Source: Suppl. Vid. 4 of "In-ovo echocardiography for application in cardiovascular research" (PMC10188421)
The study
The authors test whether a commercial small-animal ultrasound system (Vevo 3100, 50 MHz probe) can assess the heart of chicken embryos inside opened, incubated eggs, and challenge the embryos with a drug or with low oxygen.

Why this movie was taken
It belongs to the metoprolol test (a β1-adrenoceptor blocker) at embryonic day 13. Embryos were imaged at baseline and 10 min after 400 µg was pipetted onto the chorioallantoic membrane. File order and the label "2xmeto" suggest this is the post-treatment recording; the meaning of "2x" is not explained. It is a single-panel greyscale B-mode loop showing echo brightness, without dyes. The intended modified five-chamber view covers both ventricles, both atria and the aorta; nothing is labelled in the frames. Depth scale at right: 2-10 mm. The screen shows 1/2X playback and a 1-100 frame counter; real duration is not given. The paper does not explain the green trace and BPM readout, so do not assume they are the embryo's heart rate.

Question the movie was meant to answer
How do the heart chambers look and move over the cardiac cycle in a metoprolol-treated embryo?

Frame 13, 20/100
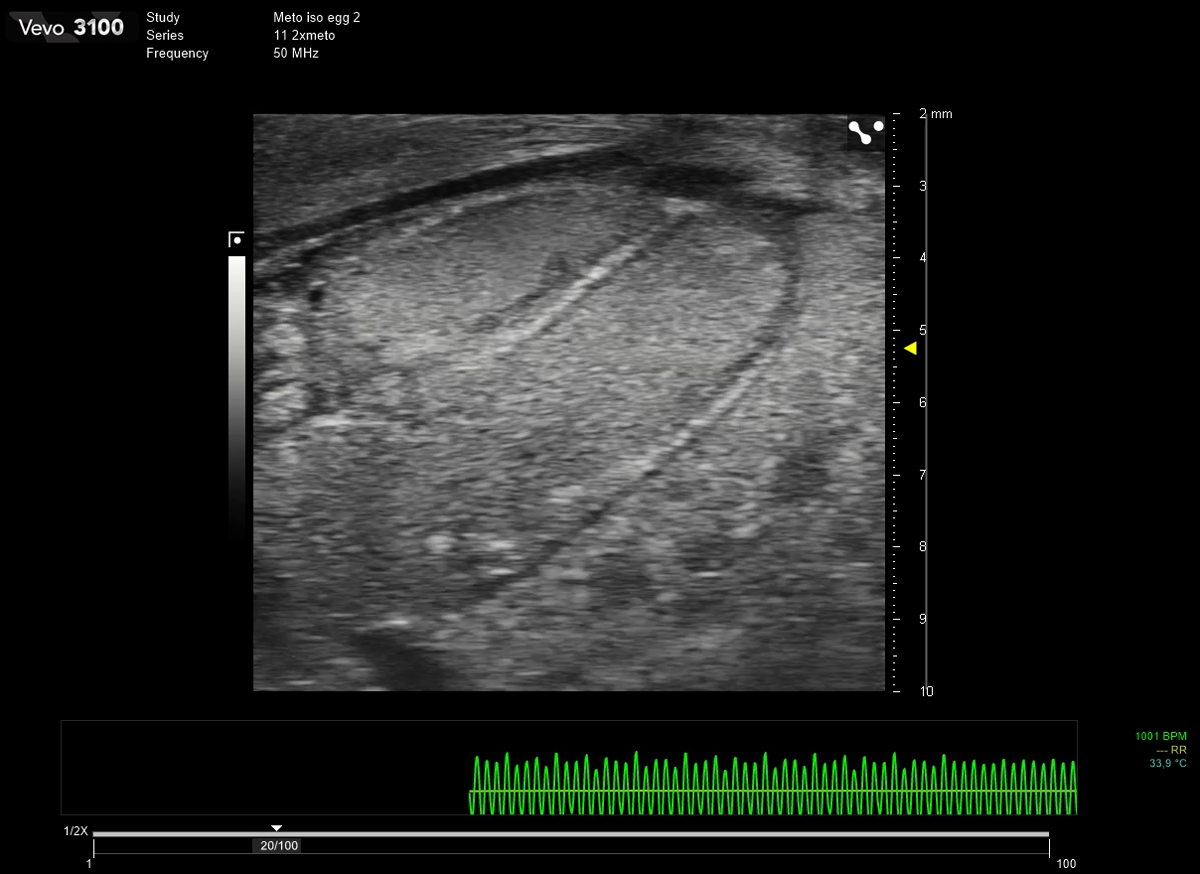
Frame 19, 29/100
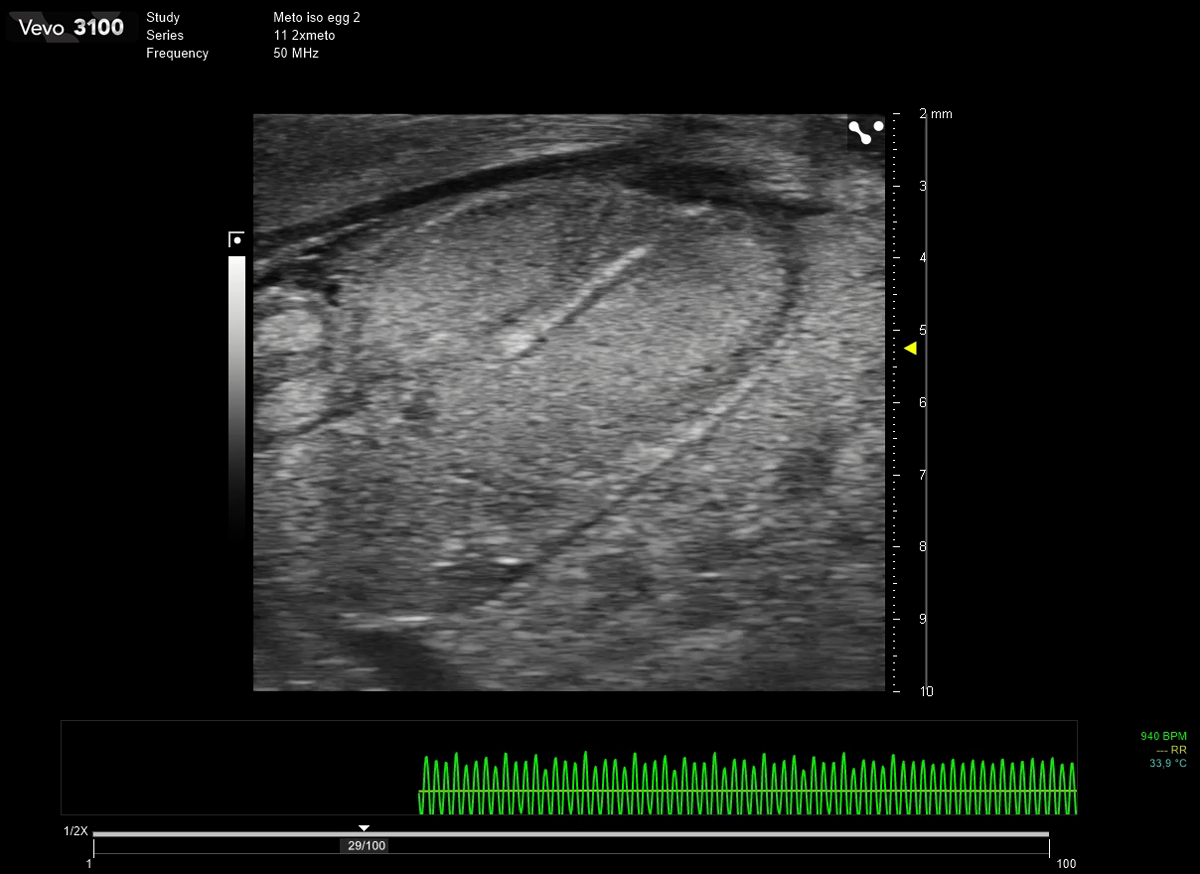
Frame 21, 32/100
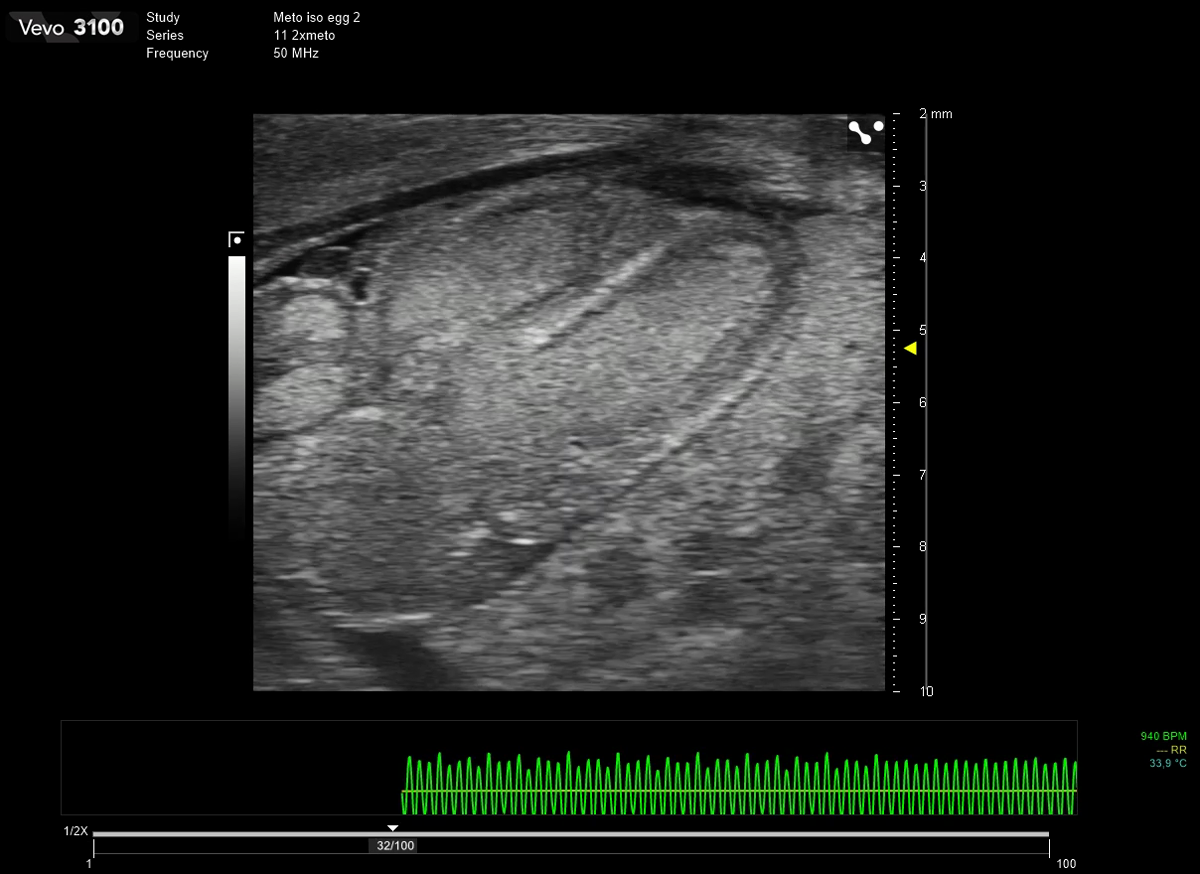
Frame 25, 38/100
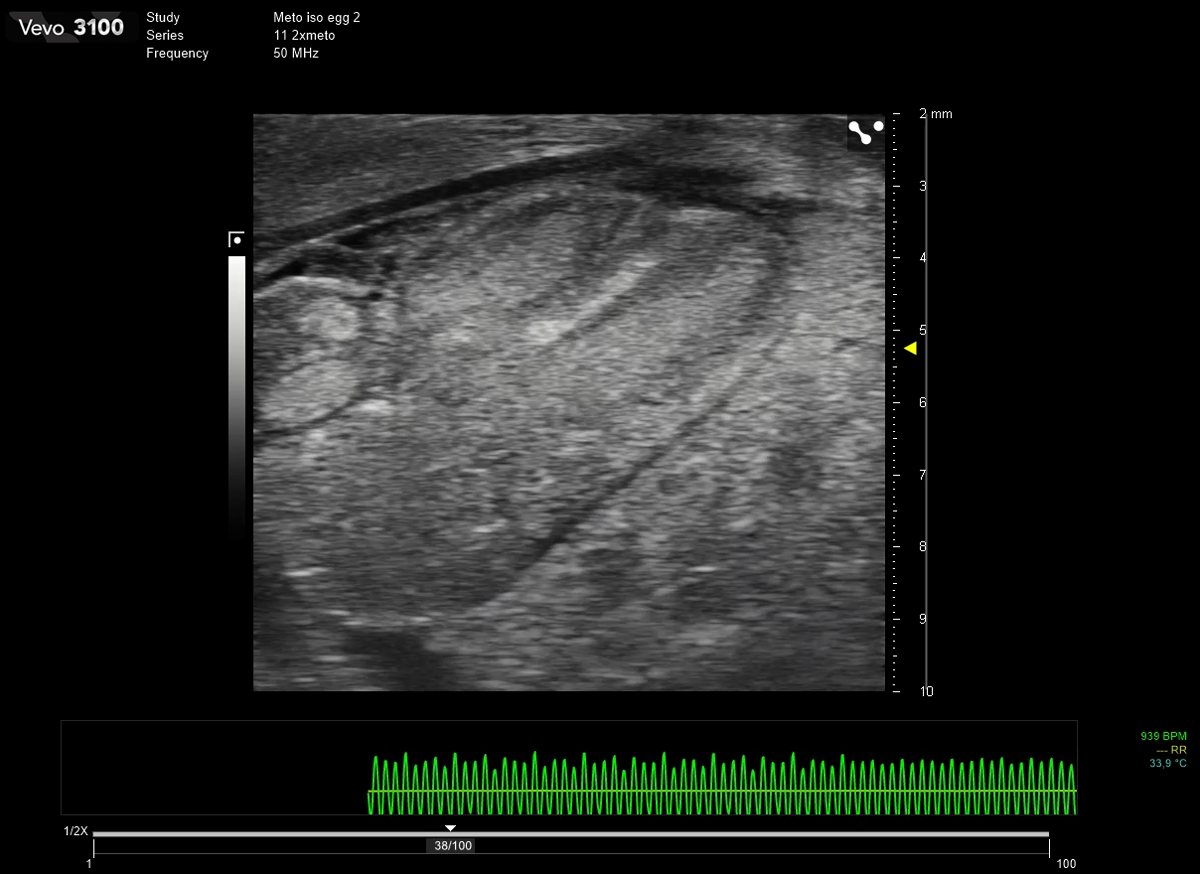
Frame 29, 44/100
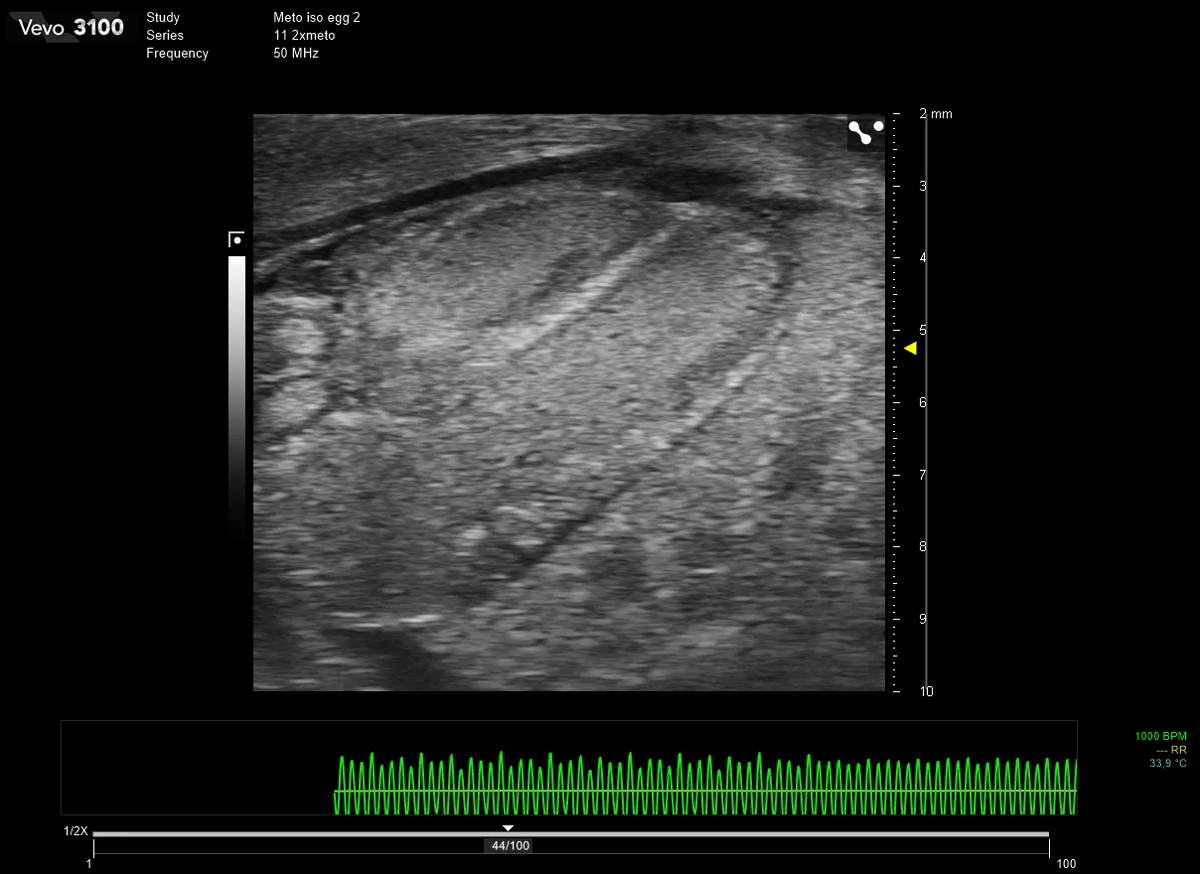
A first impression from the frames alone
The upper atrial margin becomes a bright line and moves inward with every late filling step. Frames: a short echo caps the atrial region during ejection (frames 21, 41, 62). In frames 13-14, 33-35 and 53-55 it becomes a longer bright line, about 0.2 mm deeper and several tenths of a mm farther from the apex. The notes mention this line only at clock 79, but it recurs in all three late steps. By my rough estimate, the gap to the deep border narrows by about 0.2 mm while the presumed atrioventricular junction also approaches. Inference: the atrium narrows in two directions, which is more direct support for atrial contraction than junction motion alone. A plane shift, or an oblique wall turning square to the beam, could also brighten and move the line.

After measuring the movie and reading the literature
Atrium narrows as it gives its last squeeze
In a 13-day chick embryo heart seen by ultrasound, the upper wall of the presumed left atrium drops inward by about 0.17 mm in the last moments of ventricular filling, in each of the three filling periods recorded, as expected when the atrium contracts.

As the embryonic ventricle fills, the atrium behind it first empties passively and then contracts. The first reader proposed that a line on the upper atrial margin shows this contraction. The cause cannot be tested directly here: no Doppler accompanies the loop, the plane is single, and the left atrial margin is cut off, so there is no area. What the pixels give is wall motion.

At 72 px/mm the roof echo lies at row 412 in ejection, 419 just before the last filling step and 431 during it: a late step of 0.17 mm in 3 of 3 filling periods. In the preceding interval it moves 0-1 px, and the chest wall at most 1 px in depth. The deep border beneath it barely moves, so the gap shrinks from 2.72 to 2.54 mm, and the refuting test, both moving together, fails. Nearer the groove the deep-wall echo rises about 0.13 mm, and the junction moves 0.6-0.7 mm towards the atrium, also 3 of 3. The septum jumps outward at the same moment.

Two parts of the description were wrong. The line doubles in length (34 to 72 px) but is no brighter than at end-systole (peak 216 against 220); it brightens only against the frames just before. And nearly all of its shift away from the apex, with half of its descent, comes in early filling, where recoil of the heart base is the simpler cause.

In the untreated baseline MOESM4, 4 of 4 beats show the roof stepping inward and the deep wall rising, within about a frame of the septal jump. In MOESM5 the roof steps in 5 of 5 beats, but I found no clear inward move of the deep border. So metoprolol is not needed, and two-sided narrowing stands in two of three ED 13 recordings. In MOESM4 the line lengthens but dims, which suggests wall angle to the beam rather than physiology. The ED 8 movie cannot test any of this.

Base translation contributes: nearby arteries also move deeper, in a few pairs as far as the roof, though those matches are near the image edge. It does not explain the rising deep wall.

The paper plots the A wave and its fall with metoprolol, but I found no atrial wall measurement in what I read. The nearest opened work tracked chick atrial walls at HH25, without two-step filling; in humans, shared aortic-atrial wall motion is an established M-mode sign. This is ordinary physiology, newly measured in these loops.

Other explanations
1. Whole-base translation, the base recoiling from the apex and pushing roof and vessels onto a fixed floor. Partial contributor: arteries also move deeper, and the early-filling half of the descent fits it. It does not explain the deep wall rising at the same time (main 3 of 3, MOESM4 4 of 4). About 10% as sole cause; it remains fully open for MOESM5.
2. Plane shift or a different reflector. The M-mode shows the echo continuous through the step; the roof patch matches at 0.87 between frames 13-14 and 33-34; background stays put. An out-of-plane component cannot be excluded. About 4% for the motion; for length and brightness a change of angle is preferred.
3. Probe or body movement, dropped frames: chest wall moves 1 px or less in depth; skipped clock frames and repeated frames near the end make sampling coarse but do not create the step. About 1%.
4. Metoprolol effect: not required, since two untreated baselines show the step. Different eggs and planes, so amplitudes are not comparable.

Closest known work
Nearest opened: PMC6889516 (passages): boundary tracking of 4D ultrasound in HH25 chick hearts measures atrial contraction (atrial ejection fraction 0.36). Same: chick atrial walls moving inward by ultrasound. Differs: early embryo, with no separate E and A motions; here (ED 13) the roof descends in two steps.
PMC10188421 (source, opened): same stage and view; atrial contraction shown as the Doppler A wave, not as wall motion.
PMC9640406 (opened, passages): human M-mode; aortic root and front atrial wall are interlocked and the atrial back wall almost still. Same: a shared roof moves against a nearly still border. Differs: adult human; here the deep wall also moves.
Not opened, title and opening only: PMC10122626, PMC8298253 (chick left atrial ligation), PMC13207719 (in ovo ultrasound to ED 14).
LEFT AS NEW: only the wall-motion measurement in ED 13 B-mode loops.

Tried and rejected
Fixed-column roof tracking lost the echo at end-systole because it slides sideways; segmented values used instead. MOESM5 still rests on one fixed column, so sideways slide of a sloping wall may inflate its 24 px. Junction template tracking drifted; replaced by blob detection. Patch matches on septum, posterior wall and some artery pairs were unreliable. My first reading that the line shortens in MOESM4, made by eye, was not upheld by segmentation: half-maximum length rises while the peak falls, partly a threshold effect. Full atrial area could not be measured. MOESM3 shows no comparable roof.

